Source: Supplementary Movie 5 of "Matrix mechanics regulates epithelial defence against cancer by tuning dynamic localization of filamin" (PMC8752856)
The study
The authors mix normal MDCK epithelial cells with MDCK cells carrying doxycycline-inducible, GFP-tagged oncogenic HRasV12, grow them as one monolayer on polyacrylamide gels of chosen stiffness, and ask whether matrix stiffness affects how normal cells deal with transformed neighbours.

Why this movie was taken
Fibrotic tissue can have soft and stiff patches side by side, so the authors made a hybrid gel in which a 4 kPa (soft) region meets a 90 kPa (stiff) region in one continuous surface. Left panel: live cells in greyscale, with GFP-HRasV12 cells in green; the other cells are normal. Right panel: tracks of the marked cells on black, building up over time. Coloured dots mark tracked cells: blue and green are on the green cells, the other four on surrounding normal cells. Labels give the stiffness of each side; the yellow diagonal appears to mark the boundary. The cells were followed for up to 48 h after doxycycline; the frame interval, start time and scale bar length are not given.

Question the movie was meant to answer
How do HRasV12 cells near a soft-stiff boundary, and the normal cells around them, behave over time?

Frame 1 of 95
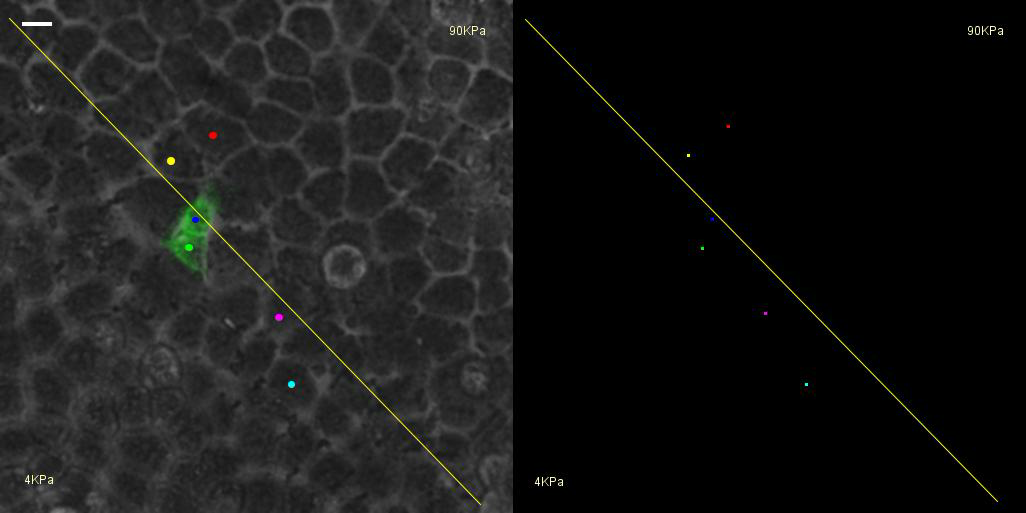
A confluent sheet of MDCK epithelial cells spans a soft-to-stiff step in its matrix, with a tiny HRasV12 clone sitting at the step. Normal MDCK cells are held together by cadherin junctions coupled to actomyosin, so each cell pulls on its neighbours and, through integrins, on the gel. In other work on soft or conventional substrates, normal epithelia use this coupling to squeeze single Ras-transformed cells out apically, a defence in which neighbours gather cytoskeletal proteins such as filamin at the contact. Stiffer matrix raises contractility and adhesion, and could alter that defence. Here one clone can sense both 4 and 90 kPa, so its cells could be extruded, persist, or be displaced toward one side.

GFP shows that HRasV12 is already expressed, in two adjoining cells lying mostly on the soft side, with one reaching across the boundary. They are angular with pointed corners rather than rounded, so neither looks extruded yet. Normal cells surround them without a gap and form a cobblestone sheet on the stiff side; their outlines are fainter on the soft side, perhaps partly from focus. One rounded normal cell on the stiff side may be dividing or dying. The tracks are still single points, so no movement can be inferred.

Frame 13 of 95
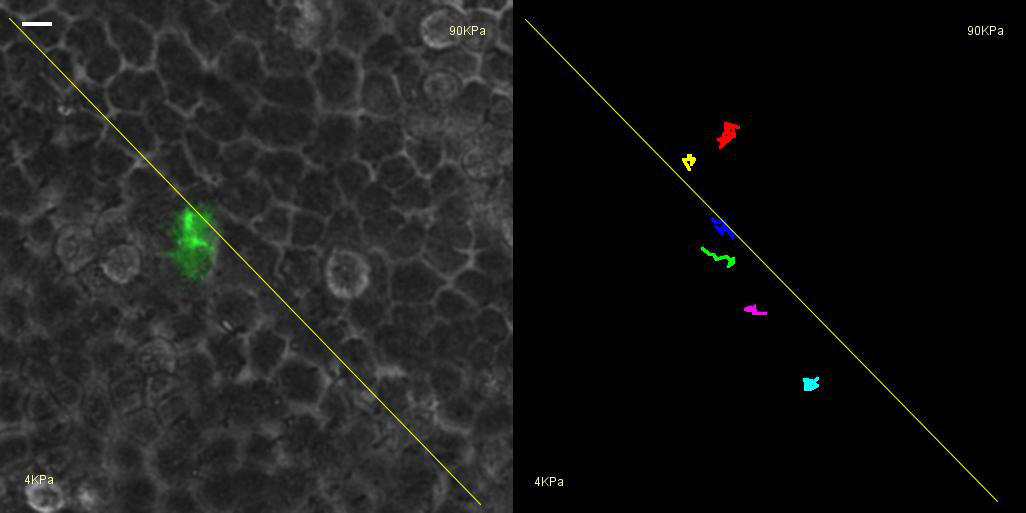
The two HRasV12 cells stay together in the monolayer and change from a spiky, stretched pair into a smoother, rounder one. Their pointed ends withdraw, and the part that reached onto the stiff side is largely gone by about frame 9, so the clone now sits almost wholly on soft matrix, against the boundary. The area covered by GFP does not shrink, so the cells are probably pulling in protrusions rather than being squeezed smaller. In other MDCK work, contact with normal cells makes RasV12 cells round and contractile (PMC6548300). Neither cell has clearly left the sheet. A bright GFP line marks where they meet, as expected if membrane-anchored Ras from two apposed membranes adds up there.

The tracks stay short. The lower HRasV12 cell's track runs a little toward the boundary and then stalls, although GFP as a whole does not advance, while normal cells mostly jiggle in place.

Beside the clone on the soft side, several non-GFP cells become rounded and sharply outlined from about frame 7; they may be rising or dividing. The rounded stiff-side cell persists throughout, making ordinary mitosis less likely unless frames are closely spaced.

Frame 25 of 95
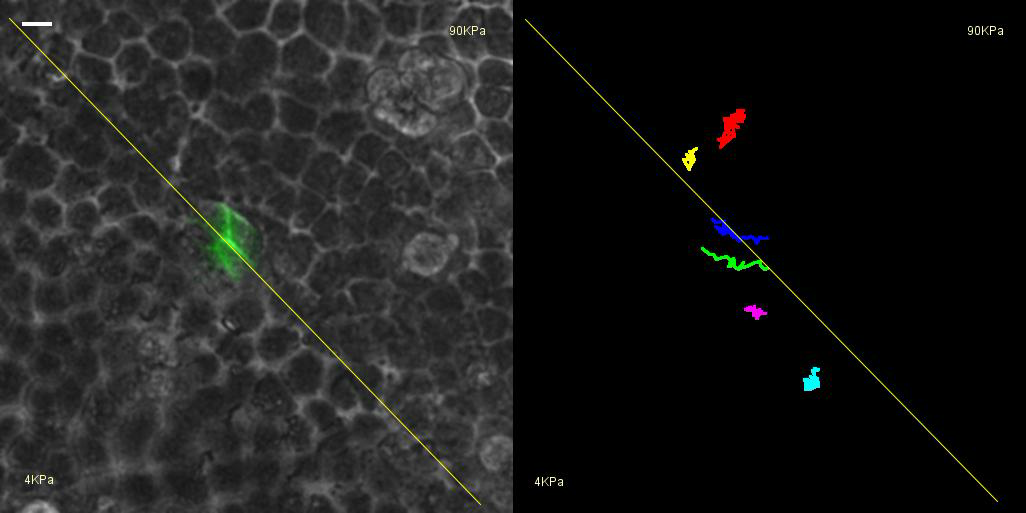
The HRasV12 pair moves from soft toward stiff matrix, and the normal sheet around it shifts the same way. The upper cell leads: it edges over the boundary by about frame 17, advances most clearly around frames 19-23, and its track now ends on the 90 kPa side, while its partner's reaches the boundary. GFP shifts by roughly half a normal cell width; neighbours on the soft side move about a third of a cell width and those on the stiff side rather less, while a speck beside the clone stays put. The clone therefore travels partly with the sheet and partly beyond it. Durotaxis of the clone, a push from soft-side neighbours, or collective durotaxis of the whole sheet, known from other monolayers (PMC8786814), would all fit. The GFP line between the pair persists, and a smooth bright arc now borders the leading cell. Neither cell has visibly been extruded.

Normal cells on the stiff side beside the clone become smaller, losing about a third of their area since frame 13, so the sheet is crowding, probably by division and inflow from the soft side. Soft-side rounded cells near the clone are gone. Further onto stiff matrix, non-GFP cells gather into a rounded cluster, and the persistent round cell glides past its neighbours, probably lying above the sheet.

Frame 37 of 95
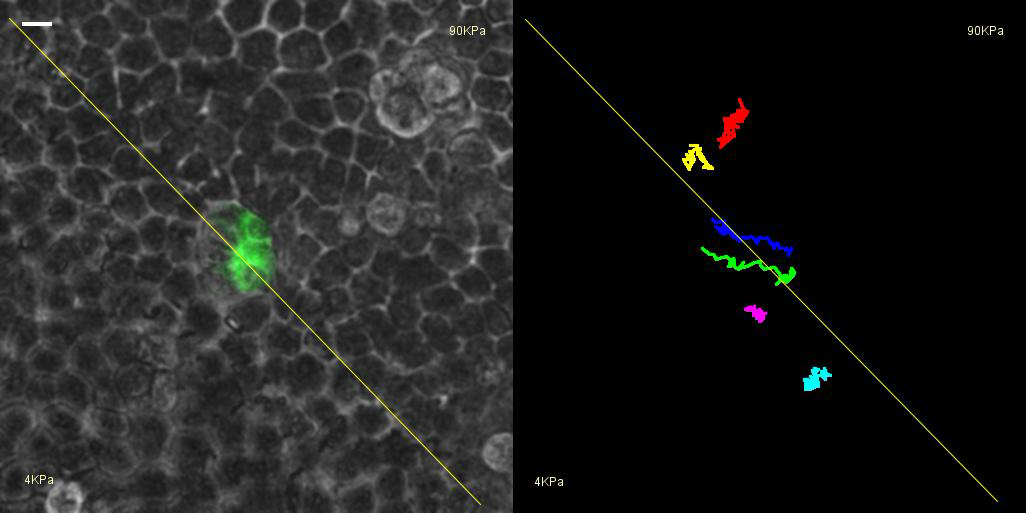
The HRasV12 clone slows at the stiffness step and rounds up. Between frames 29 and 33 the upper cell's track makes another short advance toward stiff matrix, while its partner's shuffles back and forth along the boundary. GFP moves only slightly further onto the stiff side and still straddles the step, and the tracks sit further onto stiff matrix than the GFP, so they support the direction of movement better than a completed crossing. Soft-side neighbours creep the same way by a similar small amount, so the clone gains little on the sheet.

From about frame 33 the GFP contour smooths, and by frame 37 a curved outline encloses the GFP together with a dimmer, granular area on the soft side, while GFP forms broad, bright lobes. Probably the cells are contracting and thickening, which stacks more Ras-bearing membrane in the light path; cell growth, greater expression or a focus change could add to this. In other epithelia on soft substrates, HRas drives cells into compact, raised aggregates (PMC8514103). Early apical extrusion is possible, but without a side view the cells cannot be said to have left the sheet.

The stiff-side round cell keeps gliding over intact cobblestone and from about frame 28 carries small round bodies beside it, fitting a loosely attached, dying cell.

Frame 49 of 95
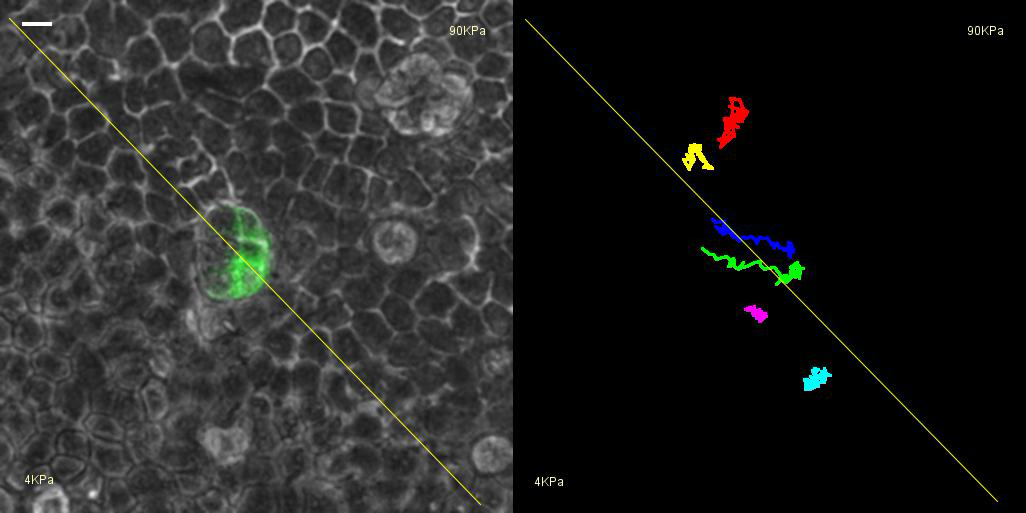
The HRasV12 clone has stalled at the stiffness step and is rounding into one smooth-edged body, which now appears to hold more than two cells. Both tracks only shuffle around their endpoints, and the GFP as a whole slips slightly back toward soft matrix, so whatever drove the earlier advance no longer produces net movement. The normal sheet beside it also makes no net advance.

From about frame 38 two bright GFP lines cross the clone where one did before, dividing the labelled part into at least three compartments, and the lines hold their places for many frames. Probably an HRasV12 cell has divided unseen; a folded membrane could look similar. From frame 45 to 49 a sharp, curved outline closes around the clone, covering roughly five times the area of a neighbouring normal cell, as expected if a growing clone is held together by cortical tension and bulges apically. Detachment is not shown, and focus also sharpens elsewhere. GFP fills mainly the stiff-facing part; a faint GFP rim follows part of the soft-facing edge, so that region may be dim HRasV12 cells, though an enclosed normal neighbour or a fluid space remains possible.

Normal cells still enclose the clone and keep getting smaller, so crowding may help restrain it. The stiff-side round cell loses its small companions but persists.

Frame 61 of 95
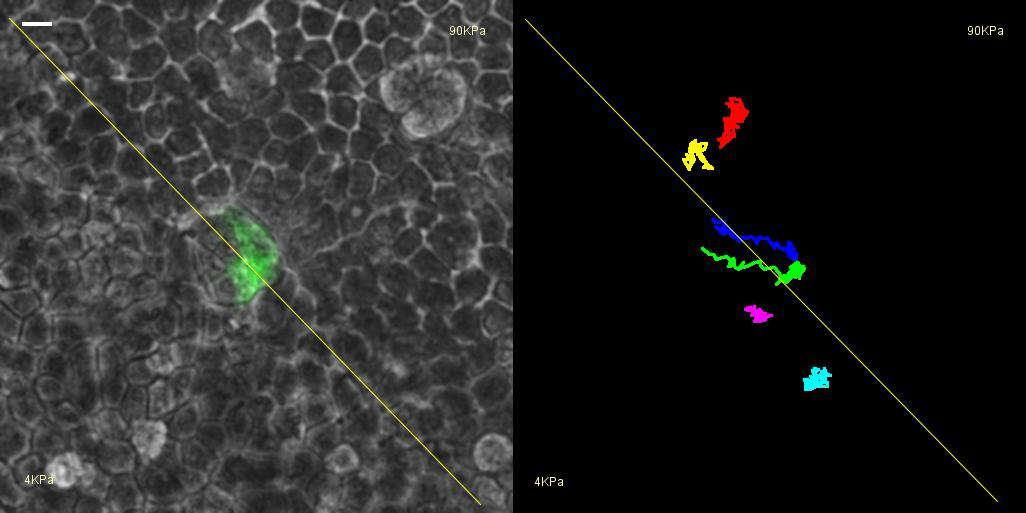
The HRasV12 clone remains held at the stiffness step, and its rounding has not progressed to extrusion. The closed outline seen at frame 49 becomes angular by about frame 57, while GFP settles into a crescent against the stiff-side neighbours, so any apical bulging has at least paused.

Within the clone, one HRasV12 cell appears to round up briefly. The lower part of the GFP separates into a rounded lobe at frames 57-58, becomes a bright ring around a dark centre at frame 59, and merges back into the crescent at frames 60-61. Mitotic rounding would fit, because a dividing cell balls up and its Ras-bearing cortex then shows as a ring; a change of focus could contribute, and no cleavage or new daughter border is seen.

The upper cell's track bends toward its partner rather than deeper onto stiff matrix. Probably cohesion within the clone and confinement by packed neighbours now outweigh whatever drove the crossing. The GFP-poor area on the soft side persists, and its identity remains unclear.

On the stiff side, the mobile round cell disappears between frames 60 and 61, consistent with loose attachment and probable loss into the medium. The non-GFP cluster becomes a smoother, compact mass before a notch appears in it. Tracked normal cells still only jiggle.

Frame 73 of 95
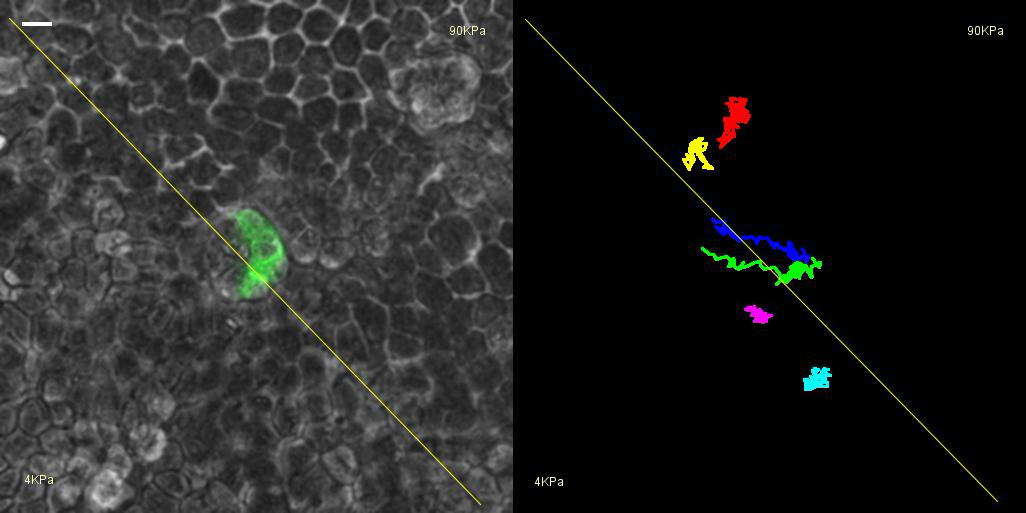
The HRasV12 clone resumes a slow advance toward stiff matrix while keeping its place in the sheet. From about frame 63 the lower cell's track probes beyond its earlier cluster onto the 90 kPa side, and the upper cell's follows with a shorter step by frame 69. The GFP crescent shifts the same way by roughly a third of a normal cell width, so the stall was a pause rather than a permanent arrest. Soft-side neighbours move less than half as far and stiff-side neighbours hardly at all, so here the clone gains on the sheet. Residual durotaxis against crowded neighbours would fit, as would spreading of a growing clone or a gentle push from the soft side.

A ring around a dark, round area persists within the crescent from about frame 61. It may be Ras-bearing membrane around a nucleus or vacuole, or a rounded cell border. By frame 73 a smooth outline encloses the clone again, so its bulging probably fluctuates; extrusion is still not shown.

Normal cells near the clone on stiff matrix now cover less than half the area they did at frame 1, so the sheet has become much denser. New non-GFP round bodies lie against the clone's stiff-facing side from about frame 71, perhaps crowded cells rising, shed or dying. The stiff-side cluster turns lobed, suggesting its cells are loosening or rounding individually.

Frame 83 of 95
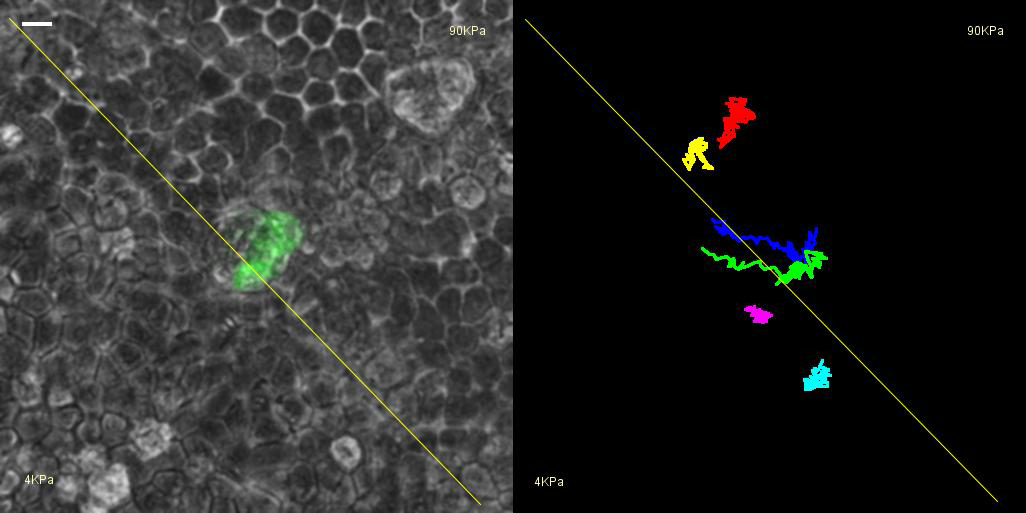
The upper part of the HRasV12 clone pushes further onto stiff matrix and stretches the clone across the step. The upper cell's track turns away from its partner and deeper into the 90 kPa side, in short steps from about frame 76, while the lower cell's track loops back and GFP at its end stays on the boundary. The crescent and its internal ring are lost by about frame 81, and by frame 83 GFP forms an elongated, uneven body whose smooth stiff-facing edge has broken up. Probably the leading cell is gaining traction on stiff matrix while contacts within the clone hold it together; relaxation of cortical tension could look similar. The normal sheet on both sides creeps toward stiff matrix as well, by about half the clone's shift, so part of this advance is shared with its neighbours. The clone remains in place, so extrusion is still not shown.

The granular, rounded normal cells beside the clone persist. Bright round cells stand out on both sides and stay round for at least ten frames, too long for ordinary mitosis unless frames are closely spaced; they are more likely raised or dying cells in a crowded sheet. On the soft side, rounded non-GFP cells gather into a second compact mass. The stiff-side cluster is compact and smooth-edged again, so its lobed form at frame 73 was not lasting loosening.

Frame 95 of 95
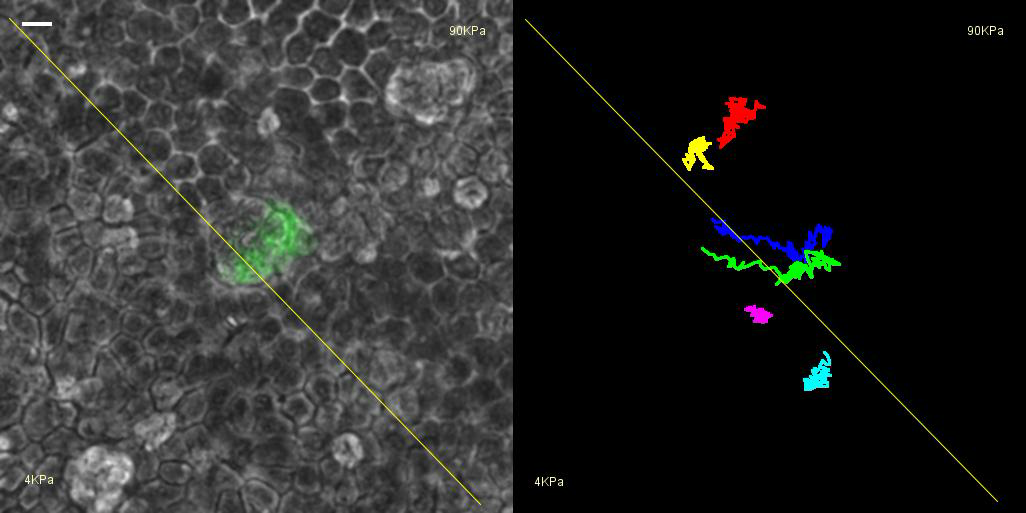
The HRasV12 clone ends the movie at the stiffness step, having crept further toward stiff matrix without visibly leaving the sheet. The upper cell's track shifts sideways and then stalls, while the lower cell's makes a late short step deeper into the 90 kPa side. GFP still spans the boundary, with about one seventh of it on soft matrix. The clone's last advance is no larger than that of the normal cells ahead of it, so here it mainly travels with the sheet. A rounded outline with a stiff-facing GFP crescent is clear again by about frame 91, so the clone probably keeps switching between stretching and rounding. The GFP surge at frame 87 is probably a display change, since specks brighten elsewhere too.

On the stiff side one small normal cell turns very bright at frame 88 and then shrinks through frame 95, fitting death better than division; the larger round cell beside it persists.

Over the movie GFP shifts by a little more than one starting cell width, while normal cells around the clone shift about two thirds of a width the same way. Most of the displacement is therefore shared with a sheet that is crowding and creeping toward stiff matrix; the remainder could be durotaxis, clone growth or unequal neighbour pressure. Extrusion may be impaired here, but one clone without a side view cannot establish that.

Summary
MDCK cells pull on neighbours through cadherin junctions and on the gel through integrins, so a transformed clone responds both to the sheet holding it and to matrix stiffness. Times are frame numbers, because the interval is not given.

At frame 1 two joined, angular HRasV12 cells lie mostly on 4 kPa matrix, with one reaching over the step. They become rounder by frame 13, then move together toward 90 kPa matrix, most clearly around frames 19-23. From about frames 37 to 61 the clone stalls and rounds up; from frame 38 its GFP shows at least three compartments, so it has probably grown by division, and one cell rounds briefly at frames 57-59, perhaps in mitosis. Slow advance resumes by frame 73, and by frame 95 most GFP lies on stiff matrix while some still spans the step.

Normal cells surround the clone throughout. On the stiff side near it they shrink to less than half their starting area by frame 73, so the sheet crowds strongly. It also creeps toward stiff matrix, by about two thirds of a starting cell width around the clone, against a little more than one width for the clone's GFP. Cortical tension probably drives the rounding, while crowding and cohesion probably limit travel. No transformed cell visibly leaves the sheet.

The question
Partly answered. Near the boundary, the HRasV12 clone moves from soft toward stiff matrix and persists, probably while multiplying. Three of the four tracked normal cells also end closer to, or deeper into, stiff matrix, though by less than the clone. Frames 1, 25, 73 and 95 show this best, and frame 49 shows the stall and rounding. The final tracks end further onto stiff matrix than most of the GFP does, so direction is more secure than distance or a completed crossing.

The cause is unresolved: much of the shift is shared with the sheet, and the rest could be durotaxis, clone growth, a push or chance wandering. On the paper's uniform 90 kPa gel, a small clone also persists, multiplies to about nine cells and wanders roughly 12 µm relative to its sheet, so neither persistence nor a sub-cell-width shift requires a step. Rounded outlines at frames 49, 73 and 95 suggest bulging, but without a side view partial extrusion cannot be excluded. One clone cannot show how general this is.

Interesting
First, the clone's rounded outline holds a GFP-poor, granular area toward the soft side, with GFP in a stiff-facing crescent (frames 49, 73, 95). It could be dim HRasV12 cells, a thin or polarised region, an enclosed normal neighbour or a fluid space. The pattern is fairly certain, its identity unknown. Confocal stacks with labelled normal-cell membranes would tell.

Second, granular, rounded non-GFP cells collect against the clone's stiff-facing side (frames 71-95). The advancing clone may compress and kill neighbours, as compaction kills susceptible cells in another MDCK competition (PMC4848481), or general crowding may force cells up. Confidence is low, since round cells appear elsewhere too. A caspase reporter, mapped against distance from many clones, would test this.

Third, a non-GFP multicellular mass persists on stiff matrix from about frame 25, and another gathers on soft matrix between about frames 65 and 80. These may be crowding-driven mounds, fluid-filled domes, or transformed cells lacking visible GFP. Their presence is clear. Side views, HRas staining and blocking division or ion transport would separate these.

